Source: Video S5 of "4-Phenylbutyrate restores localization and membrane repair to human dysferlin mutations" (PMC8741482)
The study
The authors test how patient missense mutations in dysferlin, a muscle membrane protein, affect its location and function, and test candidate drugs, including 4-phenylbutyric acid (4-PBA).

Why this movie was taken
It belongs to a laser-wounding set comparing myotubes with normal or L1341P mutant dysferlin, given 4-PBA or solvent (DMSO). GREG cells are a dysferlin-deficient mouse myoblast line; here they were transfected with normal human dysferlin, sorted, fused into myotubes and, if the number is right, treated with 1 mM 4-PBA for 24 h. Green is FM1-43, a dye in the bath that does not normally cross an intact membrane. A 405 nm laser irradiates a spot on the membrane for 5-10 s; the white arrow presumably marks it, like the arrowheads in the figure. Single confocal view, room temperature, calcium present; imaging starts before wounding, frames 1.1 s apart, about 3 min. No scale given.

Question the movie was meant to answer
After the laser wound, does dye enter the myotube, where, and how does the signal change over time?

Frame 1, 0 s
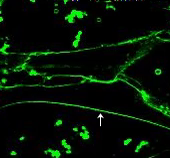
The cells here are myotubes, long multinucleated muscle cells fused from GREG myoblasts that lack their own working dysferlin and now carry the normal human protein. Each is enclosed by a sarcolemma, which FM1-43 outlines because the dye inserts into the outer leaflet and fluoresces in lipid, but is too charged to cross an intact bilayer. The targeted myotube probably lies between the smooth, thin membrane at the arrow and the more heavily labelled, branching borders where it meets its neighbours; the bright clumps beyond its free edge are most likely dead cells or membrane debris.

The laser will open a hole at the arrow. In muscle generally, calcium entering through such a hole triggers repair, with dysferlin, a calcium- and phospholipid-binding C2-domain protein, helping to bring membrane to the wound and fuse or patch it. Until the hole closes, dye can enter and light up internal membranes, so the spread and duration of the internal signal report how well sealing works. Dysferlin itself is not visible here.

For now the barrier appears intact: the sarcolemma runs unbroken past the arrow and the cytoplasm behind it is dark, with no local dye accumulation. This is the pre-wound baseline.

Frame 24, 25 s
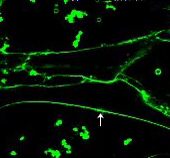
The sarcolemma at the arrow has probably now been injured: from about 13-17 s FM1-43 builds up there, and by 25 s it forms a short, slightly thickened streak along the membrane, with the first trace of a bump on its bath side from about 20 s. The rest of the free edge is unchanged, so this is a local response rather than general dye loading.

Most likely dye is slipping through a small breach and labelling lipid just beneath the surface, where it becomes fluorescent and is held. Vesicles fusing at the site, or membrane folding and bulging there, would also add dye-accessible lipid. At this resolution these cannot be told apart, and no open gap is visible.

The cytoplasm deeper in the myotube stays dark, so any entry so far is small and confined to the cortex. The signal is still rising at 25 s, so sealing cannot yet be claimed; a plateau would suggest closure, and inward spread would suggest continued leak. Calcium-triggered, dysferlin-assisted repair may be under way, but is not itself seen.

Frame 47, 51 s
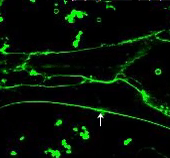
The wounded myotube is still accumulating FM1-43 at the injury, and labelled lipid builds outward as well as along the membrane. The extra label in the cortical streak roughly doubles between 25 and 51 s. The small bump on its bath side, beside the arrow, grows quickly to a maximum at about 45 s and has begun to dim by 51 s. This is probably a bleb or a bud of damaged membrane; in other wounded cells, shedding such membrane helps remove a lesion after the hole is sealed (PMC6802926). Vesicles released by exocytosis, or debris sticking to the wound, could look the same, and nothing is seen detaching.

The deep cytoplasm remains almost entirely dark, but a barely detectable speck appears inward of the wound from about 34 s. It sits in the cytoplasm well clear of the cortex, so a little dye may already be passing inward. That fits a small breach, and the continuing growth of the streak means closure is not yet proven.

Away from the wound, a thin, faint membrane process, probably from a neighbouring cell, changes its curve, likely ordinary protrusive motility or drift through the focal plane.

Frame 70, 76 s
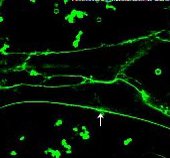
The wounded myotube now shows dye reaching membranes deeper inside. The barely detectable speck noted earlier becomes a faint, broken strand running inward from near the arrow, visible by about 64 s and clearer at 76 s, and a weak haze spreads along the cortex to both sides of the wound. FM1-43 that has slipped through the breach is probably partitioning into internal membranes, such as sarcoplasmic reticulum or a nuclear envelope, which would explain a patterned rather than uniform signal. Dye-filled endocytic vesicles or surface infoldings could look similar.

This weakens the earlier reading of a small breach that is already closing: dye is getting past the cortex, and the mean internal signal has about doubled since 51 s. It does not prove the hole is still open, since unbound dye already inside could keep finding lipid after closure. The signal remains weak and local, with most of the cytoplasm dark, so there is no flooding. The outward bump has stopped growing and loses about a third of its signal by 72 s, without visible detachment, as if part of it were drawn back or shed into another plane. The sarcolemma away from the injury keeps a continuous outline, with no sign of collapse.

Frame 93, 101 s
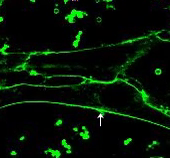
The wounded myotube keeps gaining labelled internal membrane, still without flooding. The mean signal inside nearly doubles between 76 and 101 s, though from a very low level. The strand inward of the wound becomes more continuous, the cortical haze extends further to both sides of the arrow, and by 92-101 s a faint patch is clearer on the far side of the cell, next to the bright junctional clump. Between the strand and this patch lies a rounded, dark area, possibly a nucleus surrounded by labelled ER or nuclear envelope, which would favour dye partitioning into internal membranes over surface infoldings. The far patch might instead be local endocytosis or blur from the bright junction.

At the wound, the cortical streak still brightens, but more slowly than before, and the bump recovers slightly without detaching. Slower filling at the wound could mean a narrowing or closed breach, or nearby lipid approaching saturation. The internal gain has not slowed to match, so sealing is not yet shown. The bright clump arriving in the bath at 95-101 s is probably drifting debris, not material shed from this wound.

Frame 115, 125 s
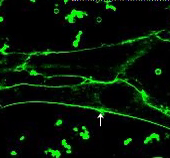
The wounded myotube keeps gaining dye on its internal membranes at a fairly steady pace, while label at the injury itself rises only slightly. The inward strand blurs into a broader, speckled haze, and the patch by the junctional clump becomes brighter and more diffuse. Faint labelling now borders more of the rounded dark area, making it stand out. This strengthens the nucleus interpretation: FM1-43 would label the surrounding ER and other membranes but find little lipid inside a nucleus. There is no nuclear marker, however, and a large vacuole or a fold in cell thickness could also exclude signal.

At the wound, the cortical streak and bump persist without detachment. In human myotubes wounded in a similar assay, internal FM1-43 rises for about 70-90 s and then levels off when the membrane has resealed (PMC7409186). Here it is still climbing more than 105 s after the first label appeared, which leaves a small residual leak, endocytosis of labelled membrane, or slow binding of dye already inside. The absence of flooding and the intact outline elsewhere argue against a large open breach, so entry is restricted, but closure is not demonstrated.

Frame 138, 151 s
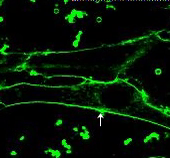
The wounded myotube continues to label internal membranes steadily, with no sudden leak. The speckled signal inward of the arrow becomes denser and reaches further along the cytoplasm, away from the rounded dark area, and the patch beside the junctional clump brightens by nearly half. The dark area stays sharply excluded as its surroundings brighten, which continues to favour a nucleus, although a vacuole remains possible. The speckling suggests FM1-43 held in ER-like membranes or small vesicles. Cytoplasm further along the same myotube, and the unwounded neighbour, stay at their starting level, so this uptake belongs to the wounded region and is not general endocytosis across the culture.

At the wound, the core of the cortical streak has levelled off, while weaker label creeps along the cortex to both sides. The bump keeps its height and shows no detachment. A steady wound with a rising interior could mean resealing followed by slow redistribution, but a small residual leak whose dye moves on to fresh membrane would look the same.

Far from the wound, a second membrane line meets the myotube's free edge within about 2 s at 126-127 s, forming a fork. It is probably a neighbour's process coming into contact or into focus; the sudden onset and distance give no link to the injury.

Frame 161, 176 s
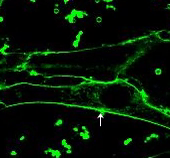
The wounded myotube has not reached a steady state: dye on internal membranes near the injury keeps rising, and the mean internal signal grows by about a quarter between 151 and 176 s. The speckled label inward of the arrow becomes denser, the patch by the junctional clump brightens by roughly a quarter, and label also thickens between the dark area and the free edge, on the side of the wound away from the speckles. Together they outline the dark area as a smooth oval. That shape strengthens the case for a nucleus bordered by labelled ER or nuclear envelope, though a vacuole is not excluded.

At the wound, the core of the cortical streak stays level and the bump remains attached or closely apposed, while fainter cortical label reaches still further along the membrane.

Over nearly three minutes dye has entered locally and slowly without flooding the cell. The barrier is therefore largely kept, which is compatible with dysferlin-supported repair, but the continuing rise is not the plateau expected of a fully resealed membrane. A slow residual leak, ongoing endocytosis or delayed binding of trapped dye are all open, and this one cell cannot separate dysferlin's contribution from that of 4-PBA.

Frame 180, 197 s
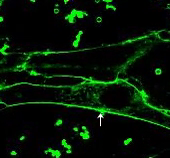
The wounded myotube is still taking up label when the recording ends. The cortical streak and bump at the arrow hold level and nothing detaches, but the speckles inward of the wound become denser and reach further along the cytoplasm, away from the oval; signal there rises by about a third between 176 and 197 s. The patch by the junctional clump gains about a tenth and flattens only in the last seconds. The dark oval, probably a nucleus, remains excluded. This advance along the cytoplasm could be FM1-43 spreading through connected ER, transport of labelled vesicles, or both.

With dye presumably still in the bath, a large open hole should flood the interior, and it does not. Yet internal signal rises while the wound stays equally bright, so label already visible in this plane is not simply moving from one place to the other; new dye, unbound dye finding lipid, or label from another plane must add to it. In a comparable human myotube assay, cells with a weak but continuous rise could not be classed as resealed or unrepaired (PMC7409186), and this cell fits that group.

Far from the wound, a small ring-like body that first showed near the opposite border now lies nearer the cell's midline in otherwise dark cytoplasm. It is probably a dye-filled endocytic vacuole or the tip of an infolding.

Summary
A myotube's sarcolemma keeps FM1-43 outside, so dye reaching internal membranes reports a breach. In other work, calcium entering a wound recruits repair membrane, and dysferlin helps this process; neither is visible here. At 0 s the sarcolemma at the arrow was smooth and the cytoplasm behind it dark. From about 13-17 s, dye accumulated at the arrow, forming a cortical streak by 25 s. A small outward bump, probably a bleb or vesicle, began at about 20 s, was largest at about 45 s, lost about a third of its signal by 72 s and then stayed in place. Internal label was first detectable at about 34 s, formed a faint inward strand by 64-76 s, and appeared as a patch across the cell by 92-101 s. A speckled haze then surrounded a dark oval, probably a nucleus, and spread along the cytoplasm until 197 s. The core of the wound streak levelled off at about 125-135 s, but internal signal kept rising at a nearly constant rate from about 75 s to the end. The cell never flooded or collapsed, so the barrier was largely kept. Complete resealing is not shown: a small residual leak, endocytosis and slow binding of trapped dye all remain possible.

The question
Largely answered for where and when. Dye-accessible signal rises first at the sarcolemma beside the arrow (13-25 s), then on probable internal membranes inward of it (faint from 34 s, clear at 64-101 s), and later around the dark oval, toward the opposite border and along the cytoplasm (101-197 s). Weak label also spreads along the cortex on both sides of the wound. Distant cytoplasm of the same myotube and the unwounded neighbour stay at baseline, so the uptake follows the wound. The wound core plateaus; the interior does not, rising by nearly half between 151 and 197 s while remaining weak. In human myotubes, internal dye levels off 70-90 s after wounding when repair succeeds, and a weak continuous rise was classed as undetermined (PMC7409186). In the neighbouring videos, one cell floods within about a minute (S6, probably L1341P dysferlin with solvent), one shows a slow, speckled rise like this one (S7, probably L1341P with 4-PBA) and one hardly changes (S4, probably normal dysferlin with solvent). These identities rest on file order, wounds may differ in size, and single cells cannot show what dysferlin or 4-PBA contributed. The single plane does not reveal when, or whether, the hole closed.

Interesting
1. The bump on the bath side of the wound grows over about 25 s, partly shrinks and then persists. It could be a bleb, shed vesicle or trapped damaged membrane. I am fairly sure of this time course but unsure what it is; its ring-like look is uncertain because the drawn arrow overlaps it. Labelling annexins or ESCRT-III during faster, three-dimensional imaging would help.

2. Internal label lags the cortical streak by about 20 s at first detection, then rises steadily and becomes speckled around the oval. The lag may be overestimated, because the display cuts off very weak signal. The rise could mean a slow leak spreading through ER and nuclear envelope, or endocytosis. Endocytosis is plausible here: far from the wound, a small ring-like body appears near the opposite border and comes to lie nearer the midline, in cytoplasm that otherwise stays dark. I am confident of the rise, less so of its cause. Washing the dye out, or adding it only after a delay, would separate a lasting leak from redistribution; ER markers and an endocytosis inhibitor would test the rest.

3. At 126-127 s a second membrane line meets the myotube's free edge far from the wound, forming a fork that persists to 197 s. The new line brightens while the older outline beyond the fork fades. It could be a neighbour's process making contact or entering focus, or local membrane separation. I am fairly sure of the fork, but a link to wounding is speculative. Differently labelled neighbours and unwounded controls would test it.

